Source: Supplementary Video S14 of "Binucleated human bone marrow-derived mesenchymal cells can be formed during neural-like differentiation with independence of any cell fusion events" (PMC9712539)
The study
The authors culture primary mesenchymal stromal cells (passage 3-4) from the bone marrow of healthy volunteers, switch them to a neural induction medium (retinoic acid, dibutyryl cAMP, BDNF, GDNF, IGF-1 in serum-free basal medium), and follow cell shape and nuclei live.

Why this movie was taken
It is one of a set following the nucleus in individual cells during neural induction. Cells were transfected by electroporation with histone H2B-GFP, which labels chromatin (green); not every cell shows green. Grey is the transmitted-light image, apparently phase contrast, overlaid with green in a single panel. In the first frame a white arrow points to a cell with a green nucleus. Widefield microscope, 37 °C; the methods give one image every 30 min within the first 71 h after induction medium was added. No clock or scale bar is visible in the two frames checked, so the exact time span and scale are unsure.

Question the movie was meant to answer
What do the shape and position of the labelled nucleus do over time, in relation to the shape of the cell, in neural induction medium?

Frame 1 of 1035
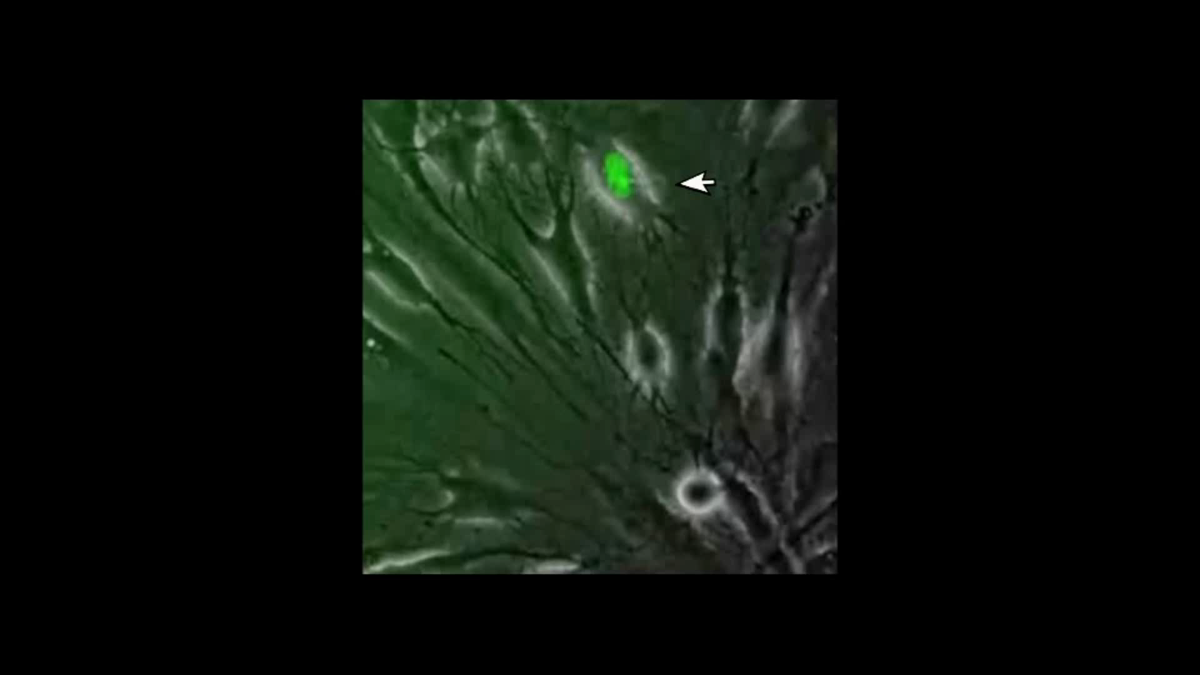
These mesenchymal stromal cells are adherent and fibroblast-like, and they normally spread flat on actin stress fibres anchored at focal adhesions. In other adherent cells, actin, microtubules and intermediate filaments connect to the nuclear lamina through LINC complexes, so cell tension helps flatten, stretch and position the nucleus. Induction medium should perturb this balance: in smooth muscle cells, dibutyryl cAMP removes stress fibres and gives a stellate shape, and raised cAMP lowers RhoA activity (PMC4727789), so here the margin may retract around a compact body and leave thin branched processes. The experiment asks whether the nucleus, marked by H2B-GFP on its chromatin, deforms and moves as the cell reshapes.

The culture is already mixed. Some cells remain long and broad, while others have drawn their cytoplasm into a thicker, halo-edged body with fine, forked extensions, so induction has probably begun to act. One cell is fully rounded; it could be contracted, entering mitosis or detaching, and without label its chromatin cannot decide. The arrowed cell is compact and spindle-shaped, with clear branching processes at one end. Its single nucleus is an elongated oval with a slightly uneven outline, lying within the body roughly along its long axis, away from those processes. The chromatin shows no mitotic figure or fragmentation. The broad diffuse fluorescence outside the nucleus is background or out-of-focus light, not chromatin.

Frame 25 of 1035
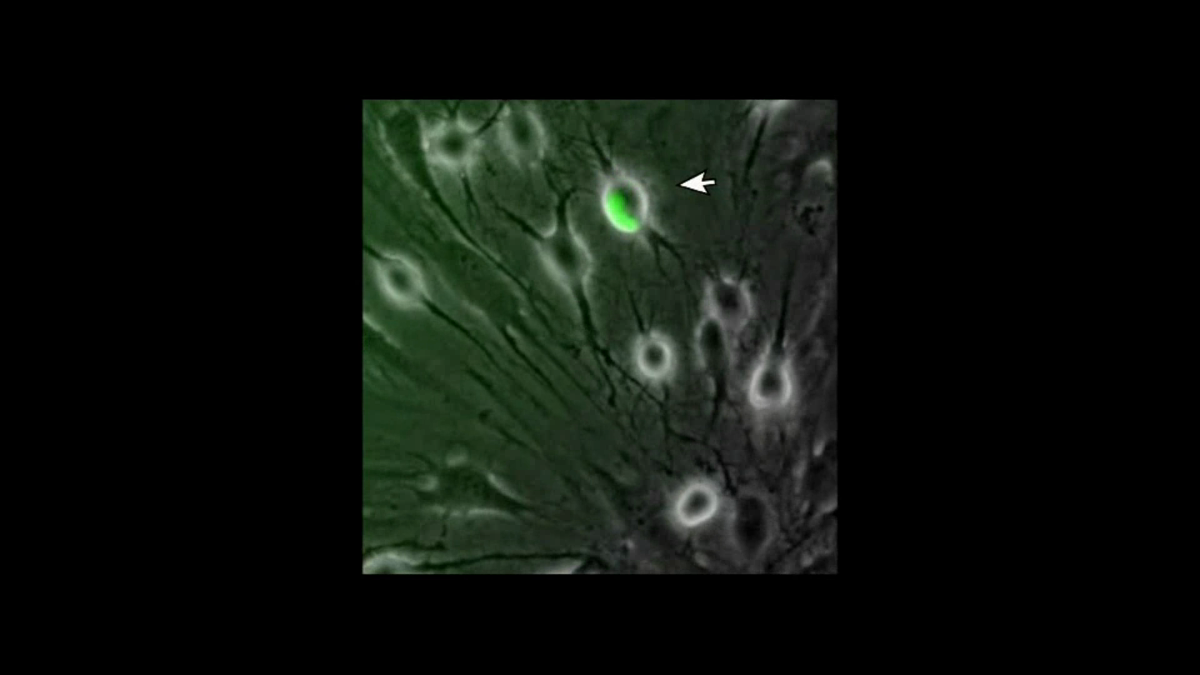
The arrowed cell is rounding up, and its nucleus is being pushed off-centre. The cell margin withdraws first, turning the spindle into a compact, bright-rimmed body while the nucleus is still oval and near the middle. The nucleus then shifts to one side and ends as a crescent along the cell edge, reaching toward the older branched processes. Rounding therefore precedes nuclear displacement here. Probably, loss of stress-fibre tension frees the nucleus, and crowded cytoplasm or cytoskeletal forces bend it against the cortex; a tilted nucleus could exaggerate the crescent. The H2B-GFP signal stays a single mass, so this is not division or fragmentation.

The processes at the opposite pole become clearer as the body draws away, so they are probably at least partly retraction remnants rather than neurite-like outgrowth. Several neighbours also shrink to round or pear-shaped bodies with fine processes, showing a shared response. The already round cell has not divided, which makes mitosis less likely.

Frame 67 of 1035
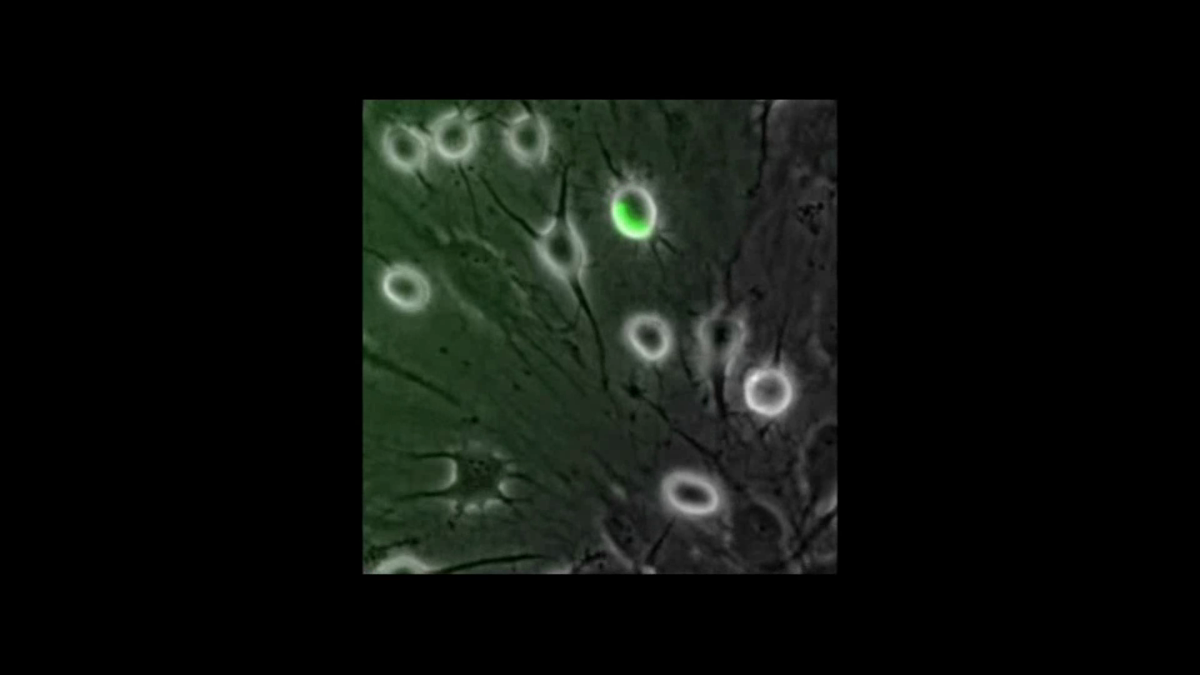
The labelled cell has now withdrawn into a rounded body that keeps a thin process at its upper pole, and its nucleus stays against one side of the cortex. The longer branches at its lower pole shorten to stubs among fine radial spikes, which supports reading them mainly as retraction remnants, not growing neurites. The H2B-GFP mass stays single while broadening from a crescent to a half-moon, then slides along the edge toward the branched pole, its inner face indented again. The nucleus therefore remains movable and deformable after rounding; cortical flow, cytoskeletal pulling or a turn of the whole cell could each explain this.

Neighbours round up at different times. A long spindle cell beyond the labelled one collapses into a ring-edged body, a pear-shaped cell becomes round, and others lose long processes. One flat cell shows an intermediate state: its margin curves inward between thin arms, probably where adhesions still hold. A multipolar neighbour keeps its processes, so the response is not uniform. No cell visibly divides, suggesting contraction rather than mitotic rounding.

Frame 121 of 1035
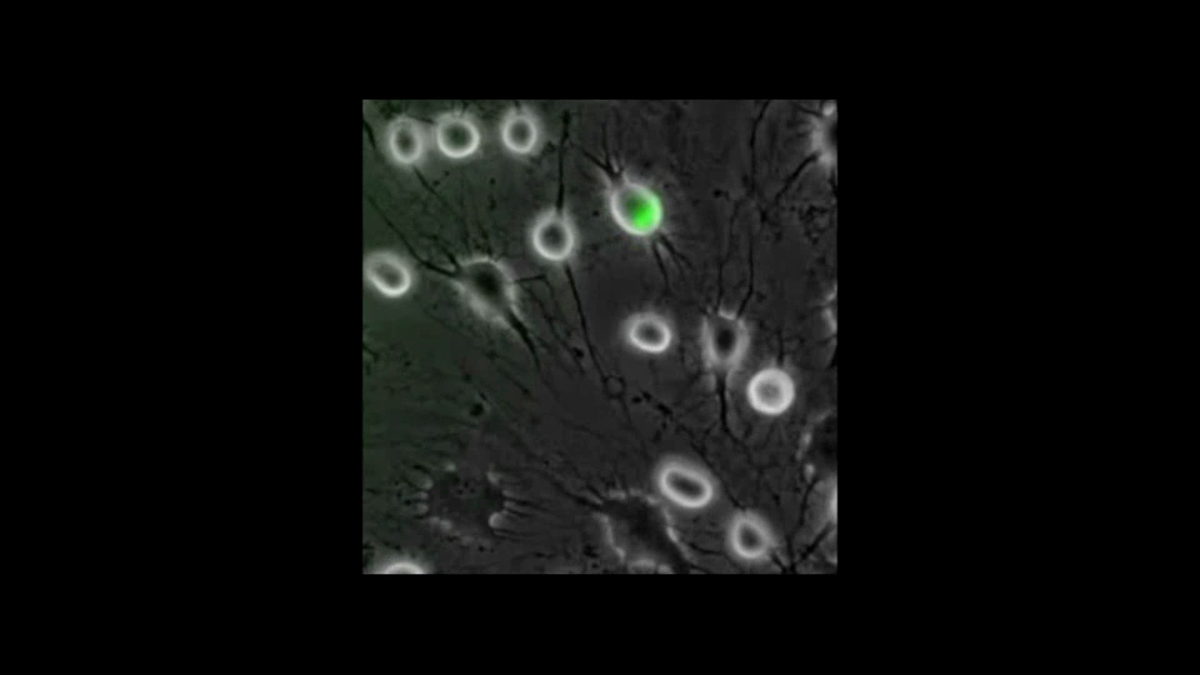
The labelled cell is rebuilding its processes from a body that stays rounded, while its nucleus keeps shifting inside. H2B-GFP chromatin travels along the edge facing the lower branches, then up the adjacent side, changing from an indented half-moon to a fuller, rounded mass. The processes keep the same poles throughout, so a turn of the whole cell is less likely, although the body could rotate beneath anchored tips. The thin upper process, present since the cell rounded, gains side branches and a tapered base late in the interval, while the lower strands shorten and lengthen again. The upper process is therefore an inherited extension being reinforced, probably by actin protrusion and microtubule entry; only its new branches and the relengthened lower strands look like outgrowth. The nucleus settles away from the upper base.

Neighbours remain asynchronous. The multipolar cell rounds up while keeping two long processes, and a flat cell beside it draws into a branched body. The flat cell I called intermediate instead spreads again, so retraction is reversible. An oval cell swivels in place, suggesting loose anchorage.

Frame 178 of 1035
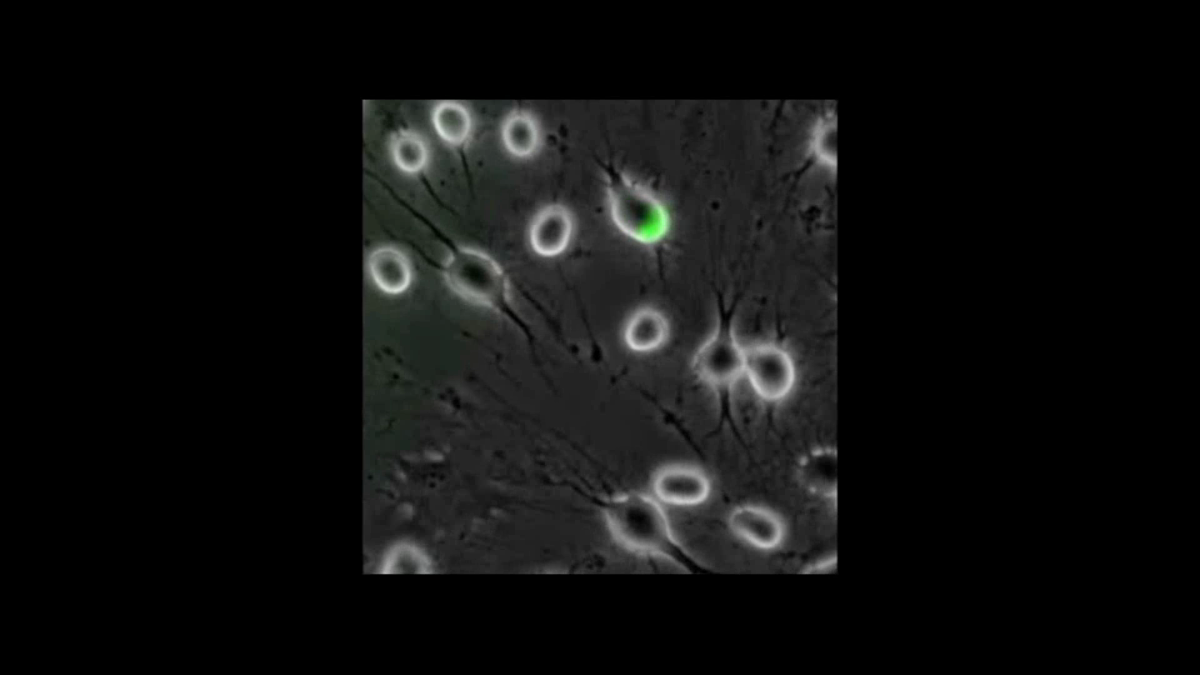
The labelled cell is becoming polarised, with its nucleus at the end opposite its stronger process. Its body stretches from round to teardrop, tapering into the upper branched base, while the lower processes thin and dwindle to about one fine strand. The lower outgrowth was therefore transient. H2B-GFP chromatin first flattens into a slanted bar across the lower side, then gathers at the blunt lower pole and ends as a crescent against the cortex. Nuclear reshaping thus continues during process formation. Probably, cytoplasm and microtubules organise toward the tapered base and leave the nucleus behind; a tilt of the nucleus could explain part of the bar shape.

Neighbours move both ways. Two flatter cells condense into bipolar bodies with long processes, and cells in a nearby row of rounded bodies extend single ones. The rounded cell with two long processes loses its connection to both, leaving a thread behind. The flat cell that respread contracts into a star, then flattens again, supporting reversible retraction.

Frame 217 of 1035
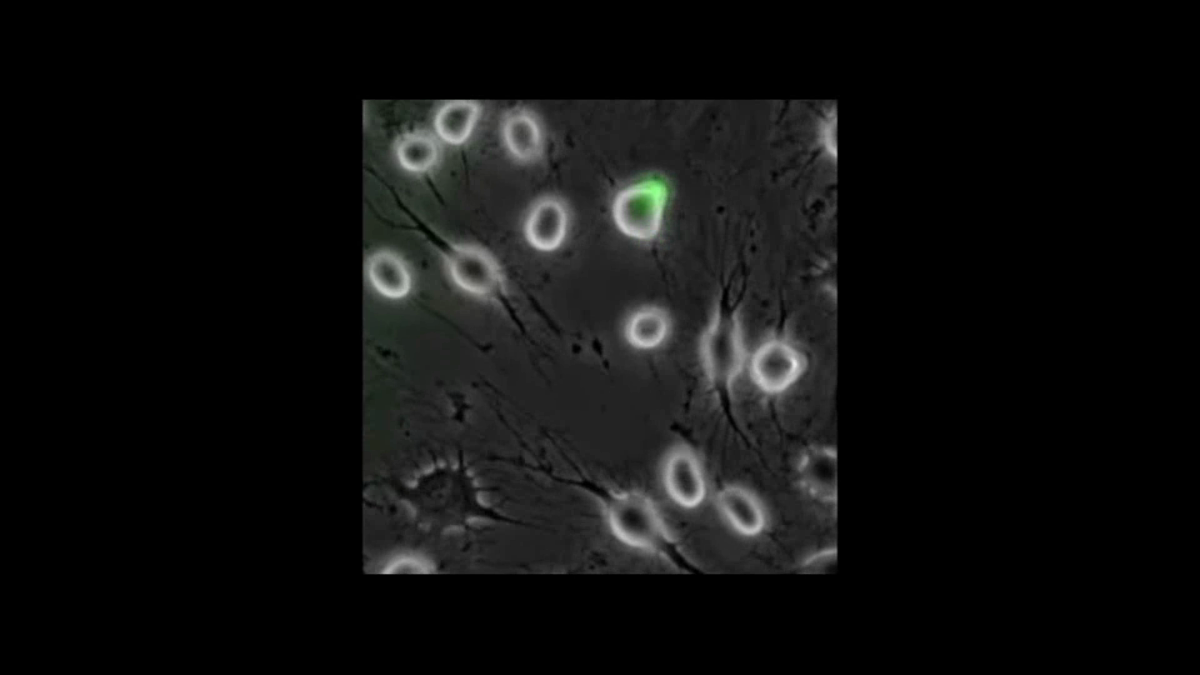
The labelled cell loses the polarity it had just gained, so its upper process was a trial rather than a commitment. The tapered base collapses first and the body rounds. The process then thins to a faint strand that looks almost disconnected by the end, while one fine strand persists at the lower pole.

Its nucleus stays peripheral but becomes more mobile. The H2B-GFP mass leaves the lower pole as an indented bar along one side, bulges at the upper shoulder, swings back down, then returns upward and appears to push the cell edge out into a lobe. Such reversals, within about 2.5 h if images are 30 min apart, suggest shifting cortical or cytoskeletal forces. Both strands keep their poles while the nucleus swings, so a turn of the whole cell explains this poorly; in other induced marrow stromal cells, nuclei also change position while projections stay in place (PMC10848534). The blurred chromatin probably reflects the nucleus rising out of focus, so its late outline is uncertain.

Elsewhere, a bipolar neighbour elongates into a spindle with strong opposite processes, while the flat cell contracts into a star again, its margin arched between arms that probably remain adherent.

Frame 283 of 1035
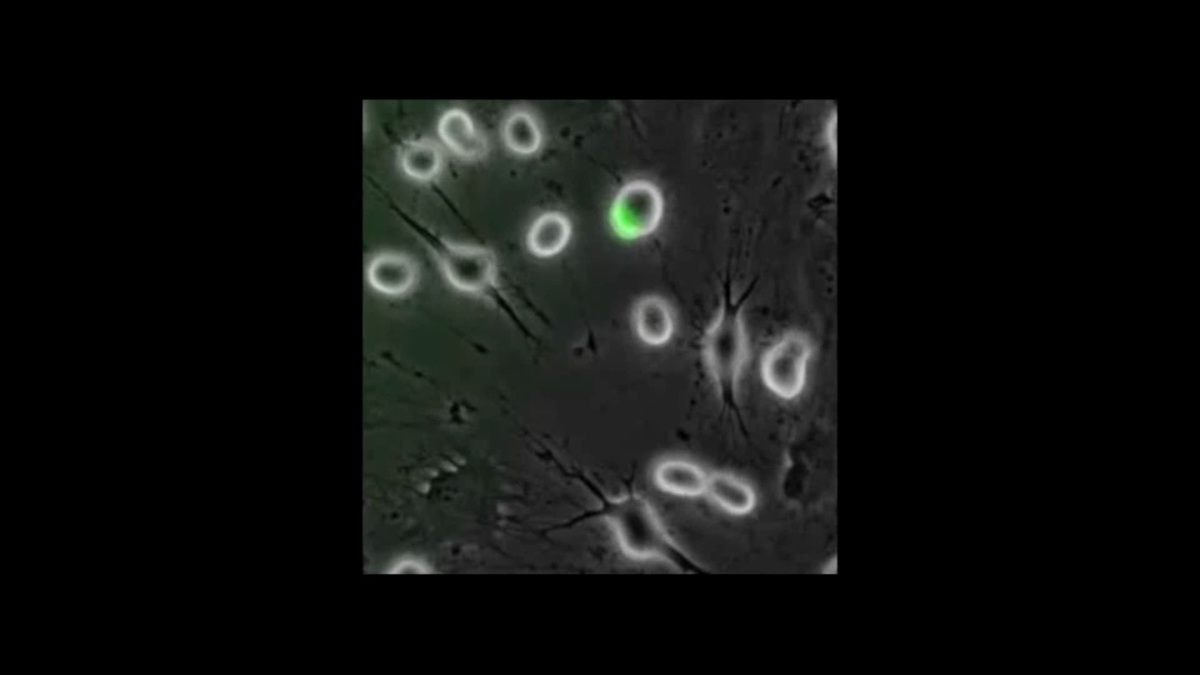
The labelled cell has settled into a rounded, process-poor state, yet its nucleus keeps travelling around the periphery. H2B-GFP chromatin moves from the upper shoulder down the adjacent side and appears on the opposite lower side. It blurs across the body twice. First the cell outline blurs too and the nucleus returns to the same shoulder, so the cell probably lifted briefly; the second blur comes as the nucleus changes sides, so it probably passed above or below focus. One compact mass returns each time, making chromatin release unlikely. The nucleus occupies an outward lobe before the crossing and another, joined by a neck, after it, then becomes a half-moon inside a smooth outline. Rigid rotation alone would not remove that lobe, so cortical contraction or flow, or a nucleus driven outward against the cortex, probably contributes.

The round cell beside the spindle also shifts a bulge around its edge, perhaps containing its unlabelled nucleus. Meanwhile, the star-shaped cell respreads until barely visible, and the lower bipolar cell strengthens a side branch, so neighbours can still spread or branch. Two separate oval cells meet end to end, mimicking division.

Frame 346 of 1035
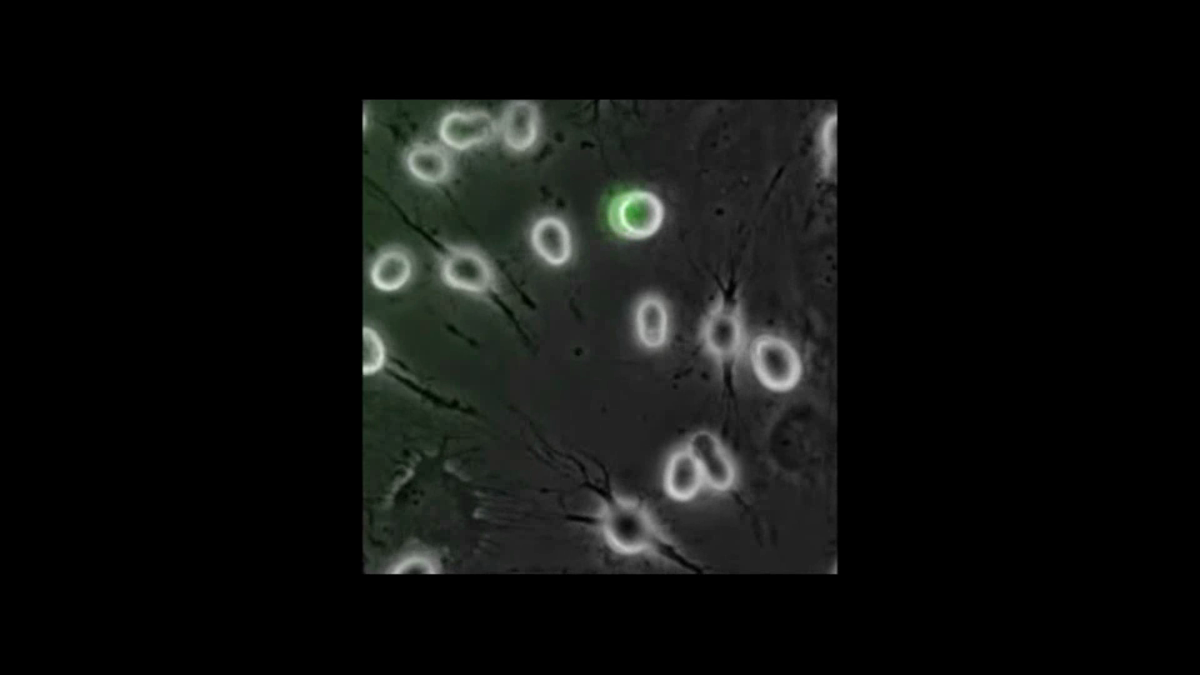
The labelled cell stays rounded and process-free, yet its nucleus keeps changing position, so nuclear movement here needs neither neurite outgrowth nor a polarised body. H2B-GFP chromatin appears in a rounded upper lobe, then an elongated side lobe, at the opposite upper edge, and back at the lower pole, where its inner face flattens. The body becomes a smooth oval between the lobed phases and the end. Rocking of a weakly anchored cell probably contributes, but the changing lobe and nuclear outline also suggest cortical forces squeezing a deformable nucleus. The final diffuse signal spans overlapping cell outlines, so the nucleus probably lies out of focus; chromatin dispersal cannot be inferred.

The adjacent spindle cell shortens into a compact body while keeping a fan of fine processes, showing that cell-body contraction and process retention can coexist. The flat cell contracts into a star and respreads again, and the paired oval cells swing from end to end to side by side, supporting contact between separate cells rather than division.

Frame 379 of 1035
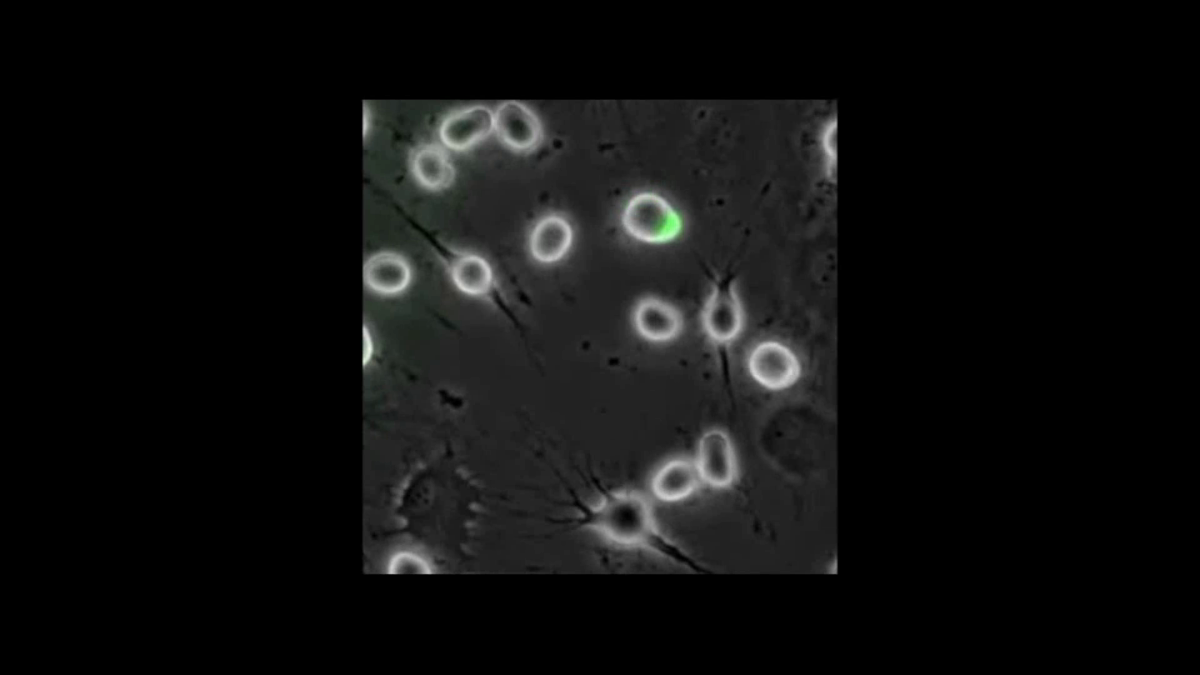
The labelled cell remains rounded and process-free, and its nucleus again swings from pole to pole. The diffuse H2B-GFP signal first fills the body, then resolves into one compact cap with a nearly straight inner face. This supports the view that the nucleus was out of focus, with chromatin intact. The cap lies in the upper lobe in two successive images and in the narrower lower side in the next, about half an hour later if images are 30 min apart. Because the egg-shaped body reorients with it, rotation of a weakly anchored cell explains this step better than the nucleus sliding inside a fixed outline, although cortical squeezing probably shapes the lobe.

The unlabelled round cell beside the spindle also moves a bulge around its edge before smoothing out, so shape cycling is not peculiar to the labelled cell. The spindle narrows to a teardrop with one main lower process. A cell only partly in view withdraws, and its long process thins and breaks into remnants, while the lower multipolar cell broadens its body and keeps its branches.

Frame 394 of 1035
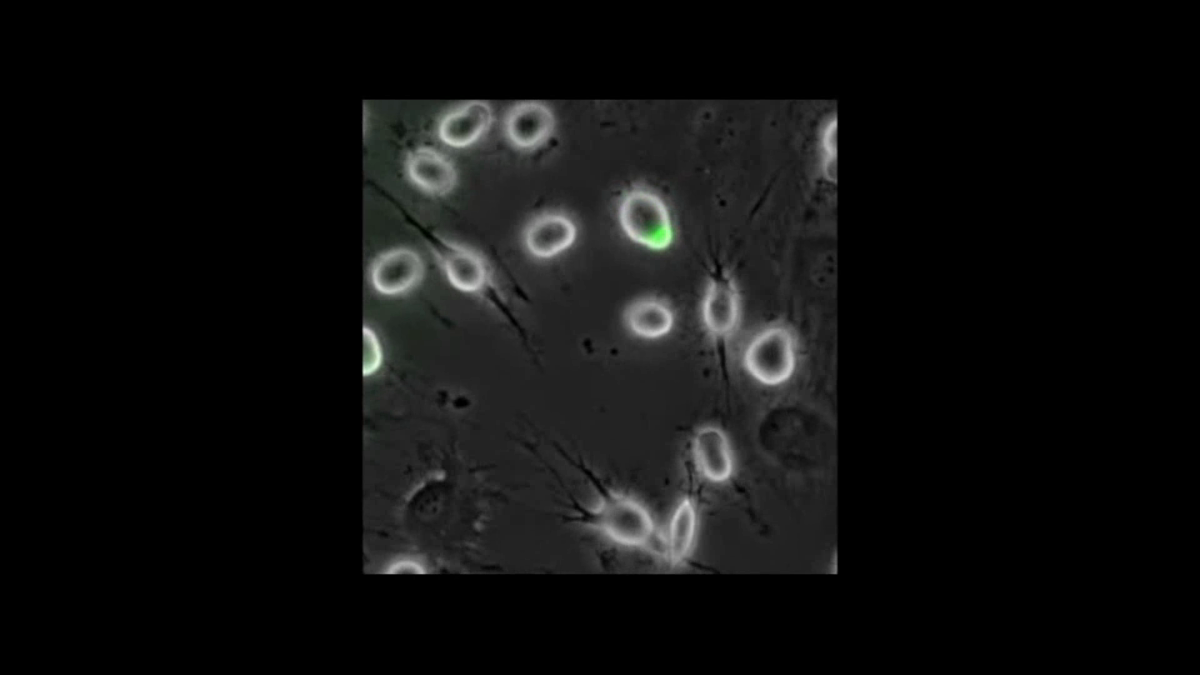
The labelled cell keeps its nucleus at one pole while the cell outline changes around it, so lobe formation does not require the nucleus to circle the cell. H2B-GFP chromatin moves from the lower side into a rounded lower lobe, separated by a neck from the rest of the body. The neck then smooths into an egg-shaped outline, leaving the chromatin compact at the narrow end. Transient cortical constriction around a nucleus-filled lobe is probable, with some rocking. No process regrows.

The paired oval cells part. The smaller one narrows into a spindle beside the multipolar cell, confirming that they were separate; fine strands near its tip may be retraction fibres or new processes. The bipolar cell lengthens its body, while the flat cell loses its scalloped margin, probably respreading.

